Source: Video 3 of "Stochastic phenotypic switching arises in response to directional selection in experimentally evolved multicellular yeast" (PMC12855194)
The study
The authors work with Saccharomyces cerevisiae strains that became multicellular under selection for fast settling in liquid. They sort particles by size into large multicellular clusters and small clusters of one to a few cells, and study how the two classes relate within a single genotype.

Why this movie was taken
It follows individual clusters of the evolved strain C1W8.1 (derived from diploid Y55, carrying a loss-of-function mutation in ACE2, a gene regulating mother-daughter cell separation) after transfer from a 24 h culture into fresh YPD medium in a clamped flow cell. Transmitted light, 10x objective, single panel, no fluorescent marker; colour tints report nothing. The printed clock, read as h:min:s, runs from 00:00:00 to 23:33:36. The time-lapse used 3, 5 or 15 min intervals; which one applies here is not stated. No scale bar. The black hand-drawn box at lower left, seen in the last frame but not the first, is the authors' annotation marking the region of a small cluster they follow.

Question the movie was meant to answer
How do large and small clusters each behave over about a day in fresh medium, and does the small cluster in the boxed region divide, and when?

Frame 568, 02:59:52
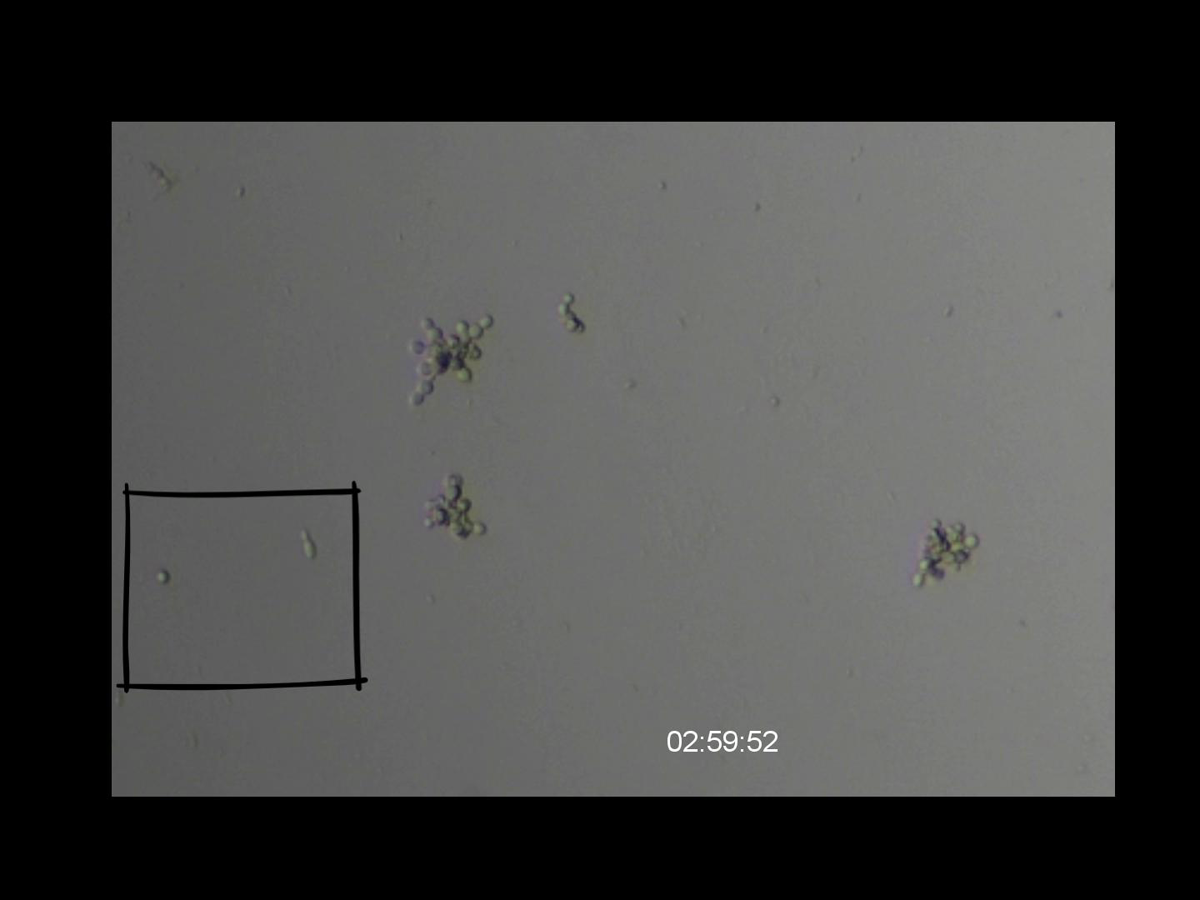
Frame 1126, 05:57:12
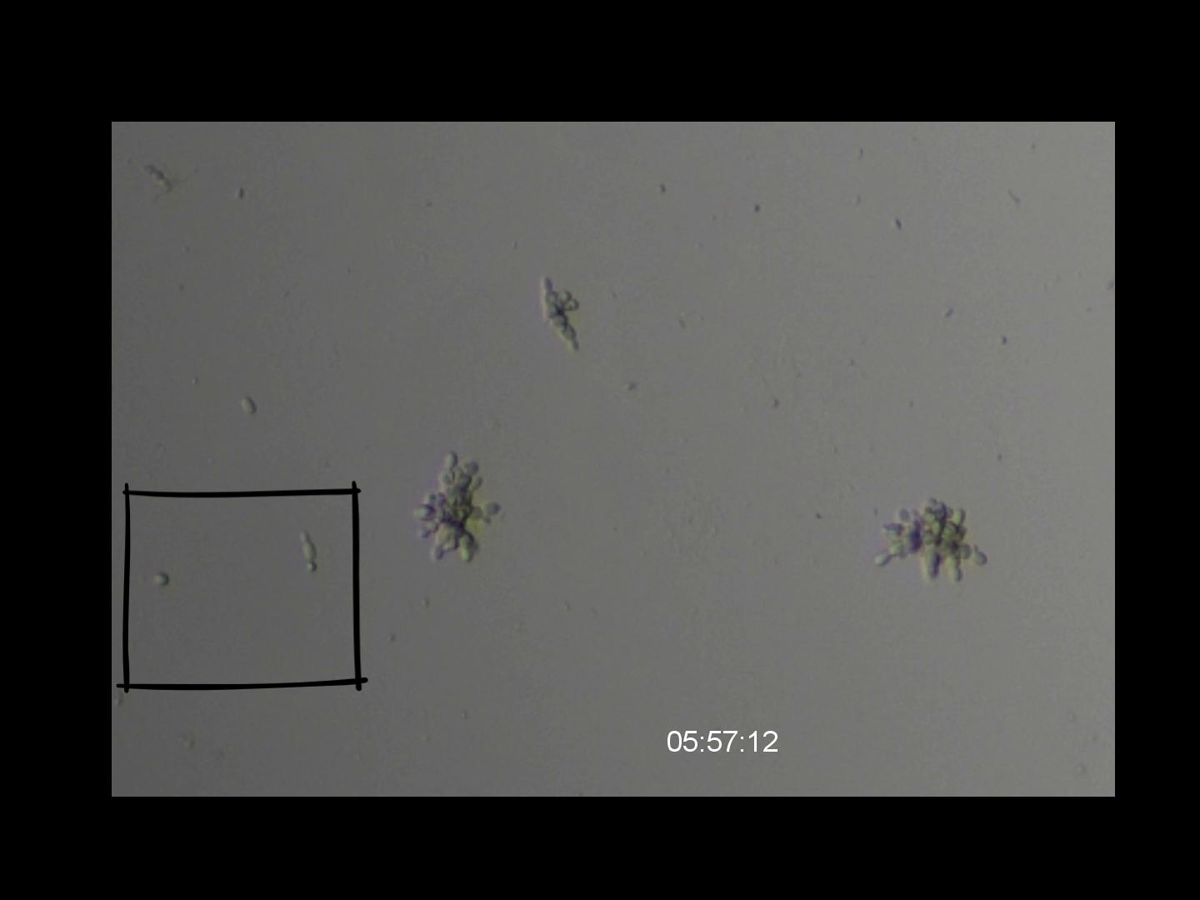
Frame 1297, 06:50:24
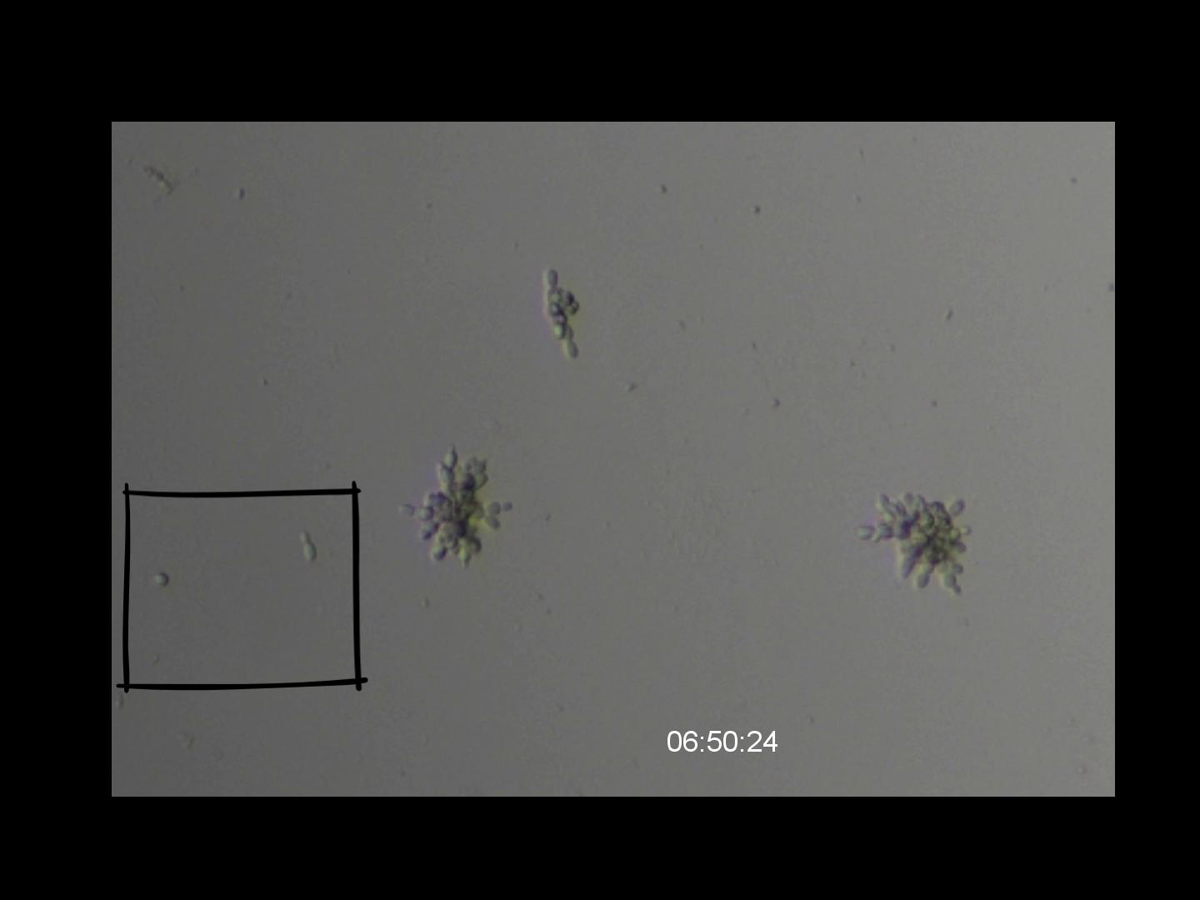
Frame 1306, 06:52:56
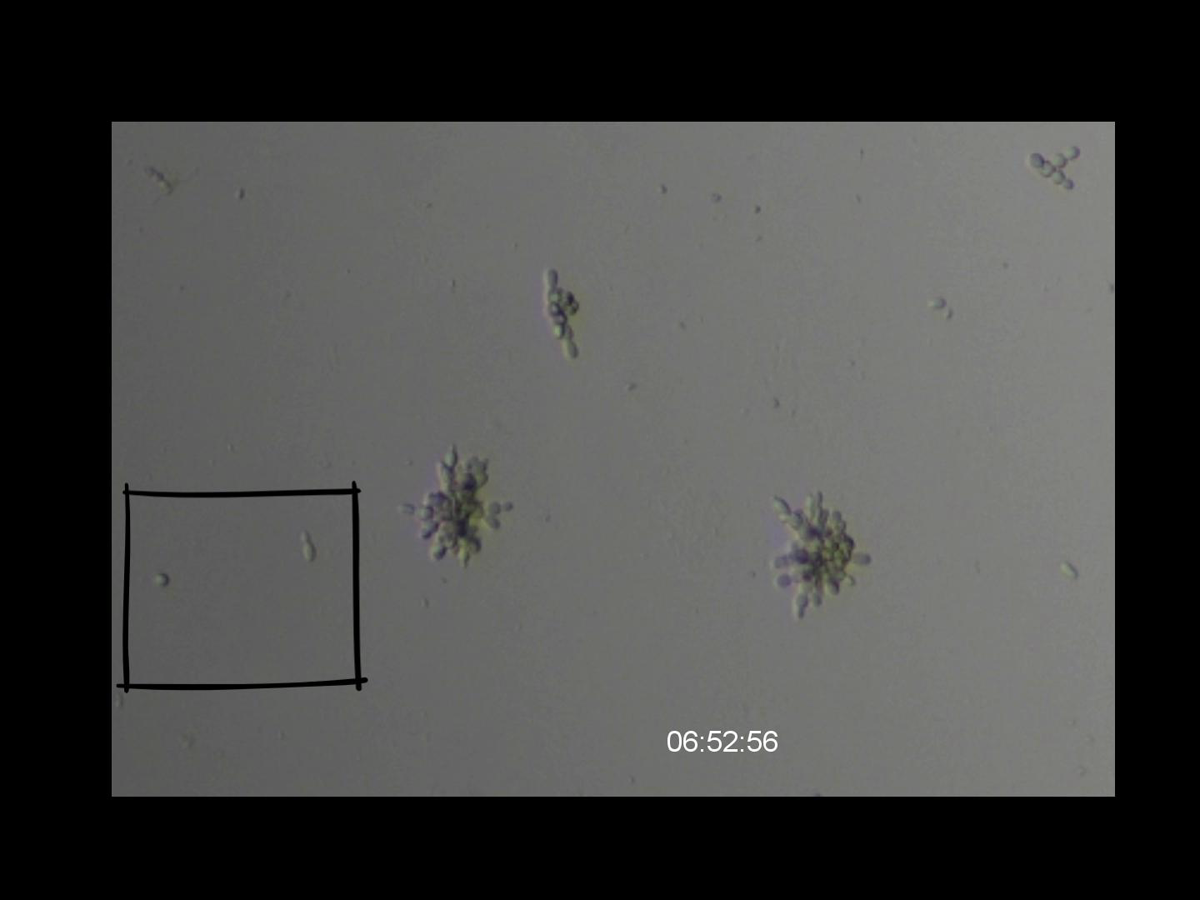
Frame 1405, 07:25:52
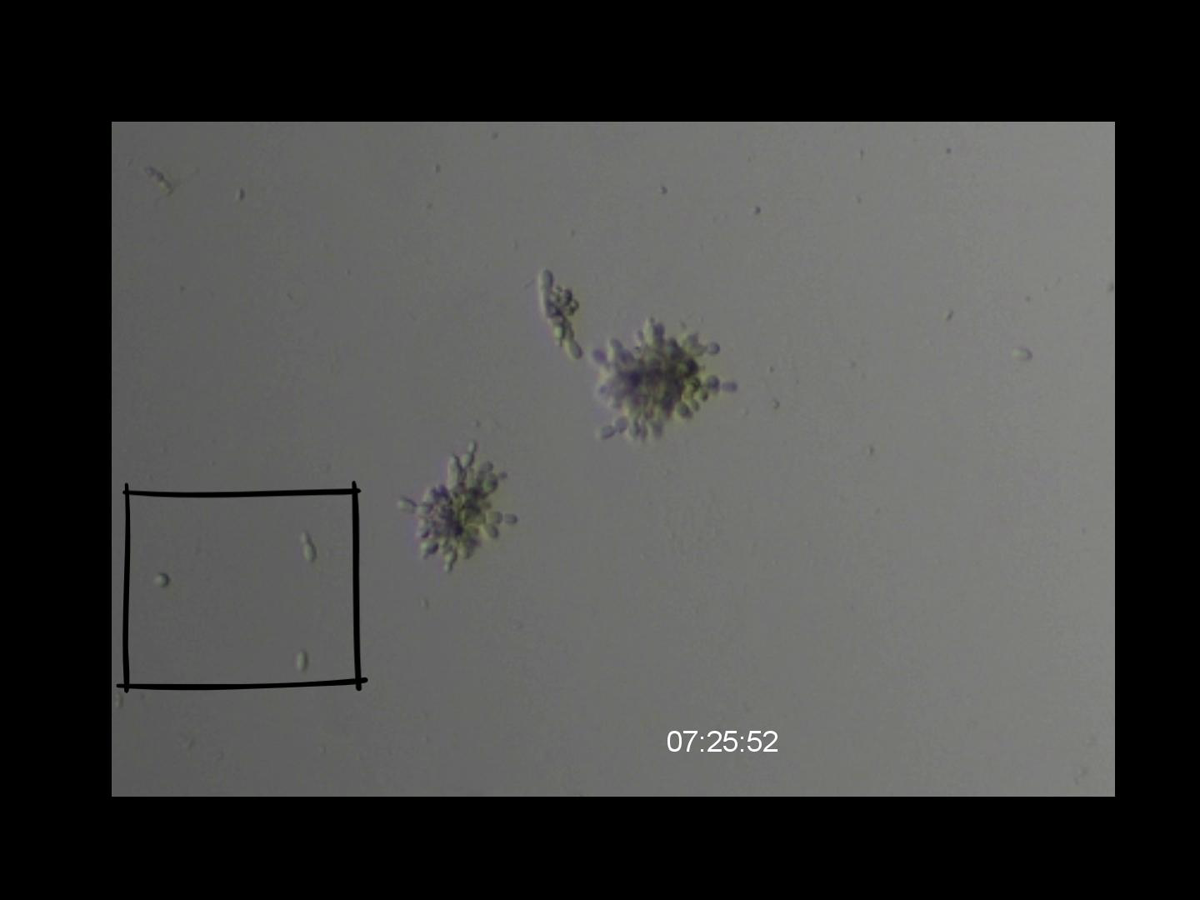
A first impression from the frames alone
The boxed mother appears to stall with a small bud or daughter that stays undersized for about six hours. Seen: a narrow tip grows from about 1:13 and lengthens the body by nearly 40% by about 1:50, then the outline holds until about 8:00, with the daughter still narrower than the mother. Established: starved or quiescent yeast usually rest unbudded in G1. Inference: a stop soon after bud emergence looks less like ordinary quiescence and more like failure during the cycle, such as a checkpoint arrest, energy collapse or terminal arrest of an aged mother. If the bud is not septated, the two share one cytoplasm, which would explain why they later shrink together. No earlier note considers an arrest inside the cell cycle.

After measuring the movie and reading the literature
Small yeast propagule stalls mid-budding, then collapses
One small yeast propagule put in fresh food grew a single bud in about half an hour, kept nearly the same outline for six hours while cell groups beside it kept growing, and then mother and bud began to shrink within the same five-minute image.

In this ace2 strain daughters stay attached, so a small daughter on a mother does not show where the cell cycle stopped. Nucleus, septum and viability were not imaged, so the arrest phase is untested.

The first reader's description holds for the 1 boxed pair. After losing two neighbours in the first hour, one smooth cell remains; a tip appears at about 1:16 and a neck soon after. Length rises from about 26 to 33-34 px, nearly all within 25-30 min, or about six images at one per 5 min. From 2 to 7.9 h length changes by -3%, area by +4% and bud width by +8%. The neck rules out tilting.

Neighbours show that the medium and method permit growth. A small fragment stranded at about 3 h buds repeatedly. One of its buds, the only one measured cleanly, widens from about 11 to 15-16 px in roughly an hour and buds at about 8.2 h; the boxed bud stays at 9-10.5 px. That fragment may not belong to the authors' small class.

The ending adds evidence. In both mother and bud the mean grey level has its best changepoint at the same image, f1513 (7.98 h; mother CI 7.94-8.02), and area falls from about 362 to 261 px. Debris, registration and the nearby round cell do not step there. A common onset fits shared cytoplasm, but later stages of the collapse are gradual and differ by about 5 min, and two separate cells could fail together. Debris contrast also shifts over 1-5 h, so slow fading then is probably focus and is not counted.

I put arrest before cytokinesis at about 45% and a finished small daughter in G1 at 38%. Checkpoint arrest, energy failure and old age cannot be separated. The second box object, a round cell, stops without a bud, so 1 of 2 small objects fits. Two Movie 1 pairs are static, but in old medium; no opened movie repeats the refeeding test.

The paper reports that division halts after 2-3 h and treats small clusters as quiescent; its model assumes no death. Figs 1 and 3 do not plot this cell, and the passages read mention neither the bud nor the collapse. Budded arrest with early death in starved yeast is known (PMC1939877), as is failure of refed senescent cells (PMC6177259). This is one new case of a known kind. Its value is a caution: the paper's halted example probably died. Nuclear, septum and viability labels on refed, sorted propagules would decide.

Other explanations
1. Division finished with a small daughter and both cells stopped in G1 (~38%). For: retained daughters in ace2 strains; asymmetric divisions on entry to quiescence (abstracts); 1 of 2 box objects stopped unbudded. Against: early end of bud growth; shared onset of collapse would need a coincidence or common trigger, and the round cell's step came at 11.0 h.
2. Local injury: adhesion, light, flow or oxygen (~12%, could also cause the arrest). For: both box cells are immobile and both eventually collapse. Against: a small fragment in the same field buds repeatedly; one yeast study put bright-field dose ~50-fold below its lowest fluorescence dose, but this lamp is unreported.
3. Reversible quiescence (~5%). Against: no recovery to 19.3 h.
4. Tilt, focus or drift as the cause (<3%). Against: a new neck, <=0.2 px shift, debris unchanged at 8 h. Focus drift is present over 1-5 h but does not produce the steps.

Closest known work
Nearest: PMC1939877 (opened, passages): nutrient-depleted yeast failing to hold G1 arrest in S phase, with replication stress and shorter life; it cites less-dense cells that include those remaining budded and undergo apoptosis more often. Same: budded arrest linked to death. Differs: arrest on starvation, not after refeeding; not ace2. Left as new: one example after refeeding, in a propagule of an ace2 cluster strain.
PMC6177259 (opened): refed single cells split into quiescent (>90% bud within 6 h) and senescent (~90% of globular-mitochondria cells do not re-proliferate). Differs: 7-day cells; no account found in what I read of one bud then a stall.
PMC8594939 (opened, passages): fate divergence at nutrient exhaustion, with a fraction dying early. Differs: entry, not refeeding.
PMC6300885 (opened, passages): hypoxia-linked incomplete cytokinesis, large-budded forms.
PMC7718758 (opened, passages): light dose in yeast imaging.
PMC3814307, PMC4528334, PMC4894574, PMC4309424: abstracts only.

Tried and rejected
First crop missed the cell; a full-array load ran out of memory. Focus or drift as the cause of the 8 h darkening: rejected. Slow fading of both cells over 1-5 h as a sign of decline: dropped, because debris changes over the same hours. In a check the mother's largest step over the longer window is a later one at 10.2 h, with -1.8 at f1513; restricted to 7-9 h her changepoint is f1513. Debris traces in a check were on empty background and were redone. Left-cluster automatic widths jump between cells after 3.5 h and are not used. The late budded cell near the left cluster is cut by the crop and tumbles. Third Movie 1 track failed.

